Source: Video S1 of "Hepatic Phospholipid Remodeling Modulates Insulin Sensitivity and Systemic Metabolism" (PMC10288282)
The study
LPCAT3 is an enzyme that puts polyunsaturated fatty acids into phosphatidylcholine, a main membrane lipid. The authors delete Lpcat3 in mouse liver (LKO mice) and study insulin signalling and metabolism.

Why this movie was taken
It is one of a set following fluorescent insulin or transferrin on primary hepatocytes from control and LKO mice, some also given liposomes. By file order and caption this one is LKO hepatocytes, from chow-fed mice, with Cy3-labelled insulin (5 nM); no liposome treatment is listed for it. Imaging began immediately after insulin was added. TIRF microscopy (100x objective) lights only the cell surface touching the coverslip; single labelled molecules appear as small spots. Magenta is taken to be Cy3-insulin. Single panel. The printed clock runs from 0 to 199 s. The methods give 2000 frames at 50 ms integration; the file has about 500 distinct frames, so many are repeats. There is a scale bar, but its length is not given. Genotype is not printed in the frames.

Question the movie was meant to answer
What happens to the labelled insulin signal at the cell surface over time in hepatocytes lacking Lpcat3?

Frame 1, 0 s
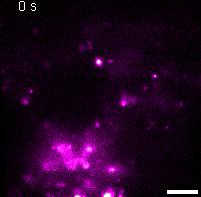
This is the underside of a primary hepatocyte, where insulin receptors in the plasma membrane meet Cy3-insulin that has diffused beneath the cell. In hepatocytes generally, insulin binding activates the receptor's kinase, and the occupied receptors gather and are internalized, largely through clathrin-coated pits. Acidifying endosomes then strip off the hormone for degradation, while many receptors recycle. Uptake therefore both clears insulin and shapes how long and from where the receptor signals. LPCAT3 supplies polyunsaturated phosphatidylcholine, which makes membranes more flexible; losing it could alter receptor mobility, clustering or the bending needed for endocytosis. The movie tests whether surface-associated insulin lingers, gathers or leaves without LPCAT3.

At clock zero, the cell already carries insulin signal, very unevenly: a large irregular patch with several bright cores, intense spots nearby, and sparse isolated puncta elsewhere. The faint puncta could be single molecules or small groups, whereas the brightest spots and the patch probably hold many insulin molecules, as receptor clusters or in vesicles just inside the membrane. The haze around the patch may come from slightly deeper label. Insulin stuck to the coverslip, uneven cell contact or hepatocyte autofluorescence could also contribute, and one frame cannot separate binding from uptake.

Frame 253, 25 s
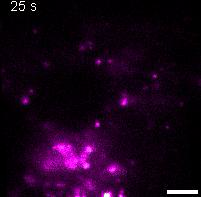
Most of the surface-associated insulin stays put over these 25 s, which suggests it is confined in receptor clusters, coated pits or vesicles held near the membrane rather than on freely diffusing receptors. The large patch keeps its bright cores and outline, and most isolated puncta hold their positions. Insulin stuck to the glass would also stay still, so immobility alone does not prove receptor binding.

Two sites lose label abruptly at almost the same moment, near 16 s. One bright isolated punctum drops by about 40% within about 0.8 s and keeps fading to less than half by 25 s, without moving sideways, while its faint neighbour persists. The other, a shoulder on a punctum across from it, first brightens into a separate spot at about 13 s, holds for some 3 s, then vanishes within about 0.8 s. That sequence could be a vesicle or receptor cluster coming closer to the glass and then leaving, or bound insulin whose Cy3 bleaches or detaches.

The cell's total signal also falls by about a quarter, so some bleaching is probably already under way. One faint isolated punctum strengthens slowly, perhaps by local gathering, but no broad wave of new binding is evident.

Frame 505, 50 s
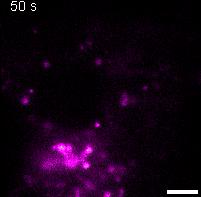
The hepatocyte surface is now losing insulin signal site by site, mostly in steps, with little new signal to replace it. The bright punctum beside the large patch drops by about a quarter near 27 s, holds until about 42 s, then falls again. Another, between the patch and the sparse region, loses over a third of its signal within about 1 s near 33 s and leaves an elongated remnant. A smaller isolated punctum disappears within about 0.4 s at 34 s, and the faint neighbour of the punctum that dimmed at 16 s goes just as quickly at 48 s. Steps this sharp at fixed positions are what one or a few Cy3 molecules give when they bleach or detach; a loaded vesicle moving inward could look similar.

Bleaching deserves more weight than before, because more sites are fading and diffuse label is thinning too, but the loss remains uneven: the large patch and a pair of puncta across the sparse region persist, and the brighter of that pair gains slightly until about 42 s. The faint punctum that was strengthening continues to rise, perhaps through local insulin accumulation. The patch's cores stand out more as the label between and around them thins, possibly leaving the most tightly held or densest insulin; saturation could hide some loss there.

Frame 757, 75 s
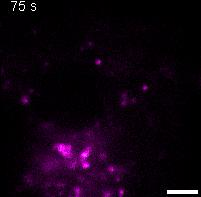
The hepatocyte's main insulin accumulation is breaking up as it loses signal at one core while neighbouring cores hold theirs. The patch's lower central core drops in two steps, near 55 s and at 68 s, leaving the upper core separated from the compact pair beside it. Such local loss fits insulin-loaded vesicles or clustered receptors moving inward, beyond the TIRF layer. Membrane lifting off the glass, hormone release or the last few Cy3 molecules at that site bleaching could also do this; uniform fading alone explains it poorly.

Beside it, the outer end of the elongated accumulation loses its brightest spot in one step near 59 s, and the label just below gains modestly about 4 s later. The loss is sudden and the gain smaller and delayed, so this is more likely one cluster going while its neighbour gains than a vesicle moving between them.

Across the sparse region, the punctum that had been strengthening since the start peaks at about 57 s, at more than twice its initial signal, then vanishes within about 0.8 s at 60 s. Slow gathering followed by loss is what a coated pit loading with receptors would give, although bleaching could have ended it. The smaller member of the persistent pair disappears at 72 s, and the punctum bordering the patch fades stepwise to almost nothing by 67 s. Another brightens by 75 s, but losses still outweigh gains.

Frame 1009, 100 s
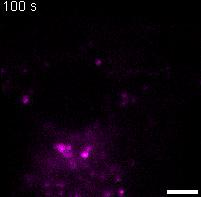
The hepatocyte loses surface insulin fastest in this interval, about 30% of its remaining signal, with a burst of separate losses around its brightest sites between 86 and 94 s. The lower spot of the compact pair holds, then is gone within about 0.4 s at 86 s, while its neighbour stays in place without brightening. A site at the cell's outer edge drops at 89 s, the upper core loses its inner half near 90 s, and what remained of the punctum beside the patch goes at about 93 s. Many molecules bleaching or unbinding independently would fade gradually, so each loss is either a vesicle or receptor cluster leaving as a unit, or only a few molecules bleaching or detaching. Dye-labelled molecules held on glass also lose signal in such steps as single dyes bleach (PMC8336786), so abruptness alone does not show uptake.

The punctum that had brightened by 75 s peaks at 77–79 s and is lost within about 0.8 s at 80 s, leaving a faint remnant. Gathering followed by loss resembles a coated pit loading and internalizing, but no coat marker is present.

The upper core has resolved into smaller spots by 96–100 s, and the surrounding haze thins, so bleaching probably contributes. Two isolated puncta persist but are dimmer, perhaps as stalled clusters or glass-bound insulin.

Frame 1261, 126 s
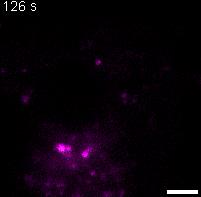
The hepatocyte's insulin loss has slowed at its two largest remaining accumulations, while smaller sites keep emptying. Both bright cores hold their position for 26 s. The pair's surviving spot dims only slightly, and the upper core regains signal, with its inner spot recovering about a quarter of its 100 s brightness. Insulin may be gathering there, or the membrane there may be settling closer to the glass; either way this label is probably in receptor clusters or in vesicles held near the membrane. The lower fringe of the upper core thins, leaving two adjoining spots.

Across the sparse region, one long-lived punctum dims between 104 and 113 s, then holds at a lower level. The cluster on the opposite side loses its lower part in one step at about 114 s, and a site at the cell's outer edge drops near 103 s. These partial, staggered losses suggest that each site holds several insulin molecules, some of which bleach, unbind or move inward. The uppermost punctum does not fade and could be a stalled cluster or glass-bound insulin.

A small punctum below the cores sharpens by 121–126 s, perhaps through local gathering. A pause at two sites in one cell says little about Lpcat3; a companion control cell also loses spot signal only slowly over this interval.

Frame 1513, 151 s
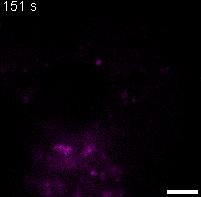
The hepatocyte now loses its last two bright insulin accumulations in sudden steps, so the stability noted at 126 s was a pause rather than lasting retention. The surviving spot of the compact pair goes within about 0.8 s at 130 s. A small spot where the lower central core had been brightens from about 127 s and disappears almost together with it; two neighbours lost so closely could mean that a stretch of membrane moved away from the glass. The upper core stays bright until 141 s, then loses one of its two adjoining spots within about 0.4 s and the other within about 0.8 s at 146 s. None visibly travels sideways first. A vesicle or receptor cluster could leave as a unit, but steady brightness followed by loss this sudden is also how a few Cy3 molecules bleach or detach, so these cores may hold less insulin than I assumed.

Dim, diffuse label remains at both sites, perhaps as leftover surface insulin, deeper vesicles or autofluorescence. The small punctum below the cores strengthens until about 134 s and persists, as does the uppermost one. The long-lived punctum across the sparse region drops by about a third at 128 s and then fades gradually. Clearance here is staggered rather than blocked.

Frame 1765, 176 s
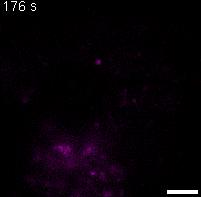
The hepatocyte has moved from losing insulin in bright packets to a slower, diffuse decline. The two residual areas left by the bright cores keep their place and dim, but not quite together: the larger fades slowly throughout, while the smaller holds until about 171 s and then loses about a fifth of its signal within about 4 s. The haze around them thins, and there are no losses as large as those before 147 s. Slow fading without movement fits bleaching of leftover label or autofluorescence at least as well as continued internalization. Fainter label farther from the sparse region also weakens, mostly by 162 s.

The uppermost punctum loses only about a tenth of its signal, which makes glass-bound insulin or a stable aggregate more likely than a receptor cluster in transit. The small punctum below the cores brightens briefly at 155 s, then returns to its earlier level or slightly below, so the local gathering I suggested has not led to sustained growth.

No clear new binding replaces the losses. Insulin may reach the cell's underside poorly, few receptors there may be free, or bleaching may outpace arrival.

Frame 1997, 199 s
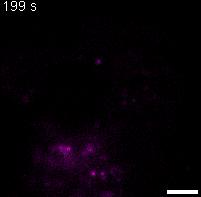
The hepatocyte's insulin loss has slowed to about a tenth of its remaining signal over 23 s, and a few sites now gain. The small punctum below the former cores is brighter from 192 s, and a faint neighbour sharpens into a distinct punctum by 184 s and stays. I wrote at 176 s that gathering there was not sustained; these later gains reopen that possibility. Each could be a few insulin-receptor complexes collecting in a small cluster or coated pit, fresh binding, or a loaded vesicle approaching the membrane. The gains may not be independent, however: both residual areas also brighten slightly after about 188 s, and one end of the larger becomes more compact by 195 s, while the surrounding haze thins. A small focus change, or this stretch of membrane settling closer to the glass, would do that, although the uppermost punctum does not brighten in parallel. Label elsewhere keeps fading.

Over 199 s, this cell lost most of its bright insulin accumulations in staggered steps, with little replacement. A companion control cell kept more of its spot signal, about 36% against 15% here, which points toward faster loss without LPCAT3. One cell of each, with no bleaching correction, cannot establish it.

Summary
Insulin that reaches the underside of a hepatocyte binds its receptor and starts signalling. In hepatocytes generally, occupied receptors cluster and are internalized, so uptake both clears insulin and shapes the signal. LPCAT3 could affect this by keeping membranes flexible.

This cell already carried Cy3-insulin signal at 0 s, in one large patch and scattered puncta. One bright punctum and a neighbour's shoulder dropped together near 16 s, and others stepped down or vanished by 50 s. The patch then broke up: its lower central core dropped near 55 and 68 s, and a burst of losses followed at 86–94 s. After a pause at the two main cores, the last bright spots disappeared at 130–146 s, without clear sideways travel. Many of these losses took less than a second. They fit clusters or vesicles leaving the TIRF layer, but release or bleaching of a few dye molecules fits at least as well. Dim residual areas then faded slowly. By 184–199 s overall loss had slowed, and two small puncta near the patch had strengthened.

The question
In this cell, which the caption gives as LKO, surface-associated insulin signal declined over 199 s in uneven, site-by-site steps, with little replacement; total signal fell by more than 80%. Comparing 0, 50, 100 and 151 s shows the patch shrinking to separate cores and then to dim residues. Signal therefore leaves the surface layer or stops fluorescing there.

The movie answers the question partly. It describes the fate of the signal clearly, but cannot separate internalization from unbinding, bleaching or loss of contact with the glass. In the companion control cell (Video S2), spots kept about 36% of their initial signal at the end, against about 15% here. That direction would suit faster loss without Lpcat3, contrary to a simple idea that stiffer membranes slow uptake. It rests on one cell of each, with different starting brightness and no bleaching correction.

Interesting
1. Five sudden losses, between 16 and 80 s, removed similar amounts of light, within about 20% of each other, each within 0.8–1.5 s. That would be expected if each were one Cy3-insulin, or the same small number, bleaching or detaching. Other sites lost smaller or larger amounts, so the unit is not fixed. Confidence: moderate on the steps, low on the number of molecules. Test: calibrate single Cy3-insulin on glass and vary laser power; bleaching rates should scale with it.

2. Two isolated puncta and the 16 s shoulder brightened before they vanished. One more than doubled over 57 s, another did so between about 45 and 78 s, and the shoulder flared for only 3 s. Gain then loss resembles receptors gathering in a pit that then leaves, but a site nearing the glass before its dye bleaches would look alike. Confidence: high on the sequence, low on the cause. Test: two-colour TIRF with clathrin, plus excess unlabelled insulin.

3. The dim residues at 151 and 199 s lie where patch cores stood at 0 s. The bright label may have overlain a lasting membrane domain, vesicle store or autofluorescent lysosomes; the patch's presence at 0 s keeps pre-existing fluorescence possible. The uppermost punctum also persisted after its early drop, losing only about a third from 50 to 199 s. Confidence: moderate on overlap, low on identity. Test: image before insulin, then add lysosome and clathrin markers.

